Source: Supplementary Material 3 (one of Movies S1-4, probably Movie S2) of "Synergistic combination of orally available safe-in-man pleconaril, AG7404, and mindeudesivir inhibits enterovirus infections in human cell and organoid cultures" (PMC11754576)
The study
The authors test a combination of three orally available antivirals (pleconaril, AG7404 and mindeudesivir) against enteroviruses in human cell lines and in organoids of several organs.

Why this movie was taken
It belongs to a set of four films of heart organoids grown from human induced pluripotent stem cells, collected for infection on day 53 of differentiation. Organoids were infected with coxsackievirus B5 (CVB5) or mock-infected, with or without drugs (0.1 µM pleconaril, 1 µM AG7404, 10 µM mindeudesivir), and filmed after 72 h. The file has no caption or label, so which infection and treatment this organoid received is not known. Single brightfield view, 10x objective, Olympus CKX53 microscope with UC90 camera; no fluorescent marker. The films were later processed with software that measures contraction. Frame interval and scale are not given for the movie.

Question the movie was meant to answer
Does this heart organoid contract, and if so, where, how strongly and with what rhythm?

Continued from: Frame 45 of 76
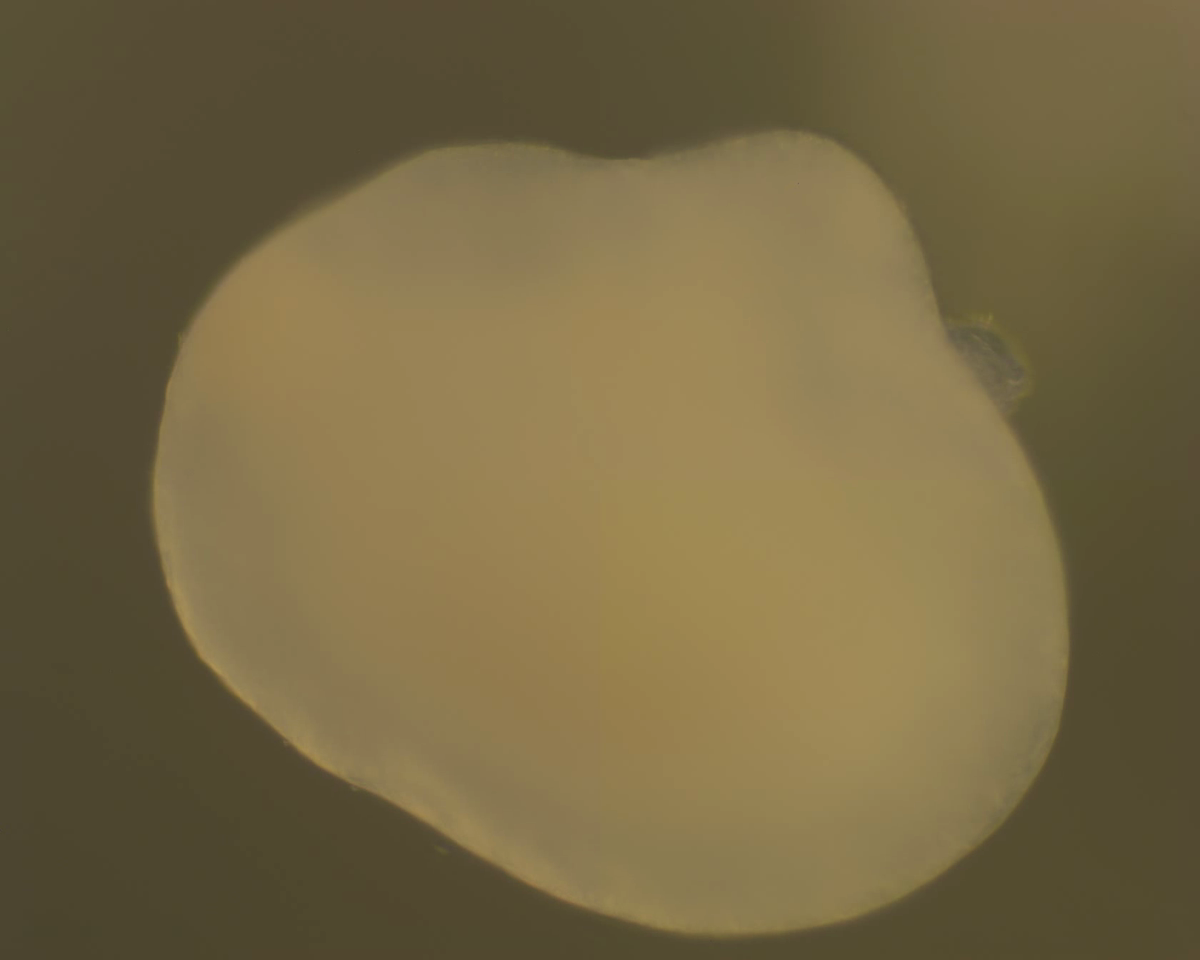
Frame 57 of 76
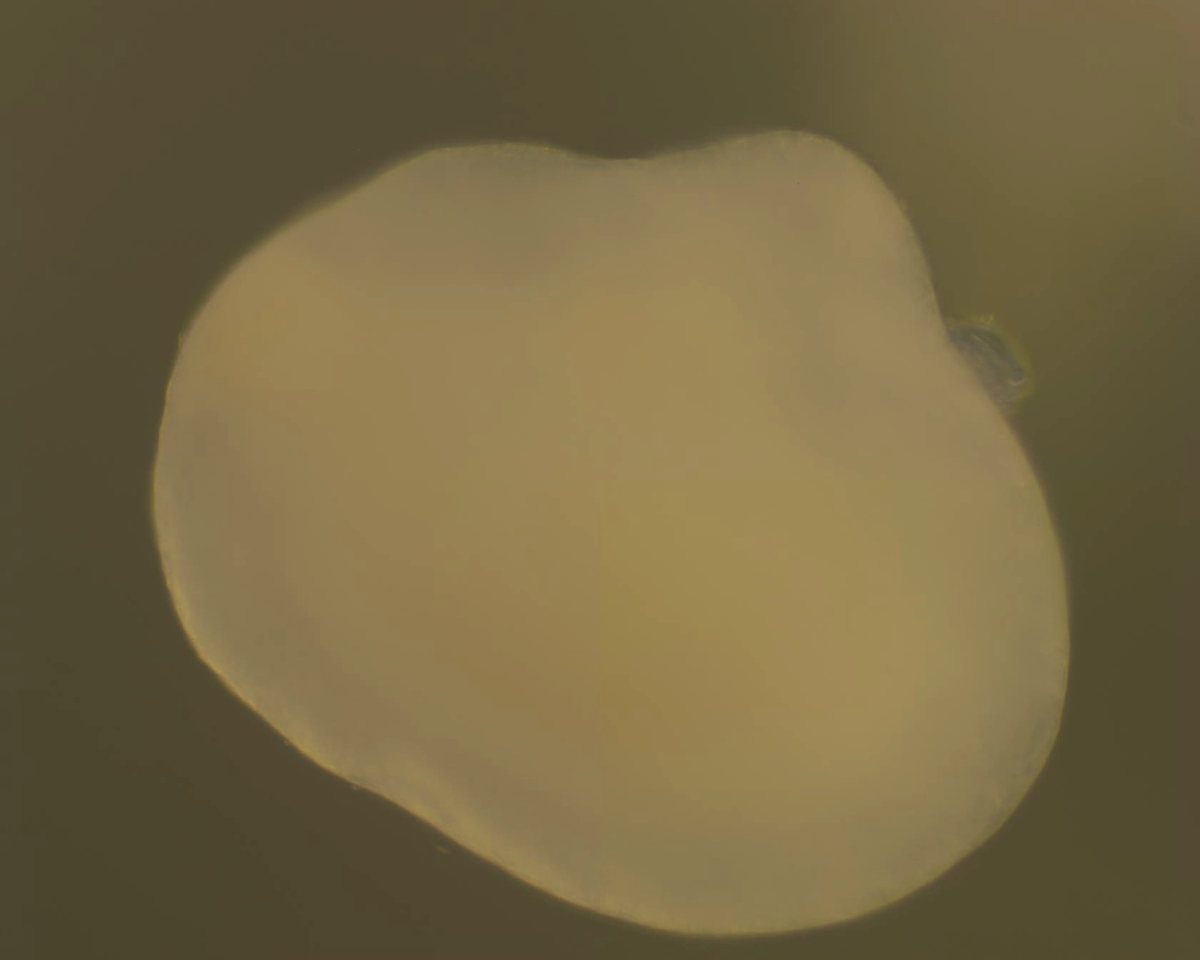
The heart organoid still beats in the same place and returns to the same resting state. It contracts twice more: the lower-left flank pulls inward at frame 48, stays in through frame 49 and eases out by frame 51; after quiet frames 52 and 53 it starts in at frame 54, is deepest at frame 55, eases back at frame 56 and is almost at rest by frame 57. The opposite margin below the clump bulges slightly outward with each pull.

The gaps are about 6.2 and 6.4 frames, so the nine beats so far hold one steady interval near 6.3 frames. The small differences are no larger than whole-frame sampling would leave.

The pull takes under two frames and the release about three. This asymmetry probably still reflects rapid calcium release followed by slower SERCA reuptake. The matching outlines at frames 45 and 57 give no sign of building contracture or tissue loss, although stability over a short film cannot exclude infection or reveal treatment.

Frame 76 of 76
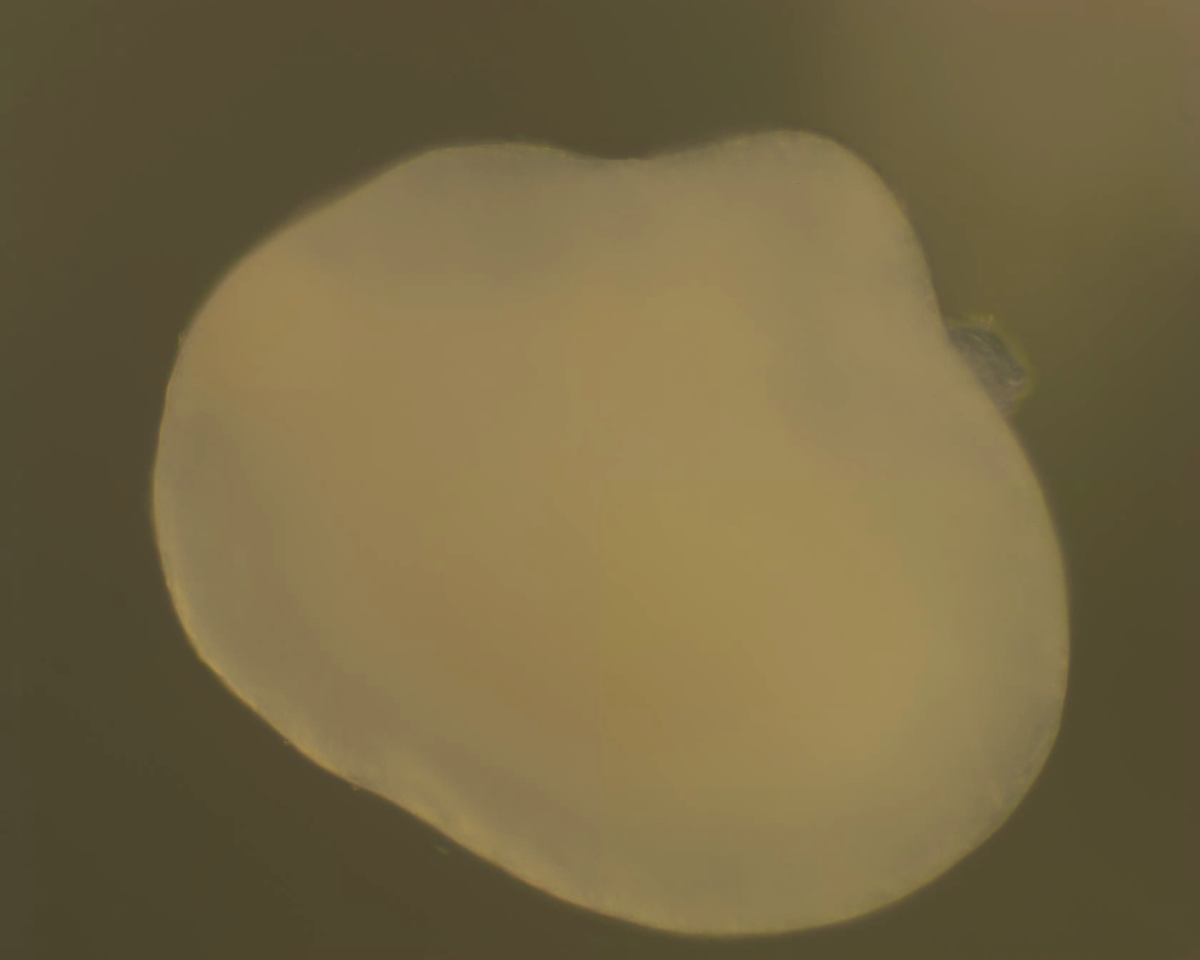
The heart organoid beats three more times and ends the film with the same rhythm and resting shape. The lower-left flank is deepest at frame 61, is drawn in across frames 67 and 68, and pulls in again at frame 73 to be deepest at frame 74; each time it eases back over about three frames as the bulging margin below the clump retreats. At frame 76 it is near rest.

These onsets are again about 6.2 to 6.4 frames apart, which makes twelve beats with a mean interval of 6.3 frames and a scatter of only about a tenth of a frame. No beat is dropped, premature or followed by a pause, so a single dominant pacemaker with reliable conduction is the simplest reading.

Calcium is probably still cleared in time for near-full relaxation before each beat, since the resting outline matches frame 57 and the depth of the pull has not changed. The organoid therefore contracts regularly to the end, with a small movement greatest at one flank, but this cannot reveal its infection or treatment.

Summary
This heart organoid is still beating. The likely system is a group of pacemaker-like cells that depolarise spontaneously and excite coupled cardiomyocytes. Calcium release then shortens their sarcomeres, and SERCA reuptake with elastic recoil restores the shape. None of these steps is imaged directly; the movie shows only the deformation. The lower-left flank first pulls in at frame 4, stays mostly drawn in through frame 5 and relaxes by about frame 7. Twelve such pulls occur, starting near frames 4, 10, 16, 23, 29, 35, 42, 48, 54, 61, 67 and 73, about 6.3 frames apart. Each pull takes a little under two frames and release about three, followed by about two quiet frames. Amplitude and resting outline hold to frame 76, with no visible fatigue, contracture or tissue loss.

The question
Partly. The organoid clearly contracts: frame 4 against frame 2, and frame 17 against frames 15 and 20, show the pull, and it repeats throughout. Visible movement is strongest at the lower-left flank, while the right upper lobe and the clump-bearing side move outward and the far left margin barely moves. Part of this is the whole organoid shifting toward its upper right, but it also changes shape: it narrows by just under one per cent across the moving flank and lengthens slightly at right angles, with almost constant projected area. The flank itself moves by a little over one per cent of the organoid's width, similarly in every beat; force was not measured. Rhythm is regular, twelve beats with about a tenth of a frame of scatter, but beats per minute cannot be given without the frame interval. The origin of the impulse, and the organoid's infection and treatment, remain unknown. Of the three companion films, also uncaptioned, two show regular beats about 7.3 to 7.4 frames apart, and one shows no beat, only slow settling, in an organoid ringed by shed cells. This organoid resembles the beating pair, which fits mock treatment or drug protection better than severe infection, but that is a guess.

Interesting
First, movement centres on one flank. Muscle may be concentrated there, or the whole organoid may contract while geometry, contact with the dish or stiff non-muscle tissue hides it elsewhere. The upper-left shoulder draws in slightly and peaks about one frame after the flank in every beat, which could be later activation or passive recoil. I am confident of the uneven motion, not its cause. Calcium imaging from several sides, then troponin T staining, would separate these.

Second, the twelve beats keep very even spacing, which suggests one dominant pacemaker with reliable conduction to the flank. Confidence is moderate because sampling is coarse and the film short. Faster, longer recording with optical mapping would test it, and an HCN blocker such as ivabradine would show whether that current sets the rate.

Third, a ragged clump stays attached and is carried, probably passively, in step with the margin beside it, which remains intact. It could be dying cells, virus-damaged tissue or a harmless outgrowth; I cannot tell which. A viability dye, cleaved caspase-3 and viral VP1 staining, compared with mock-infected organoids, would decide.

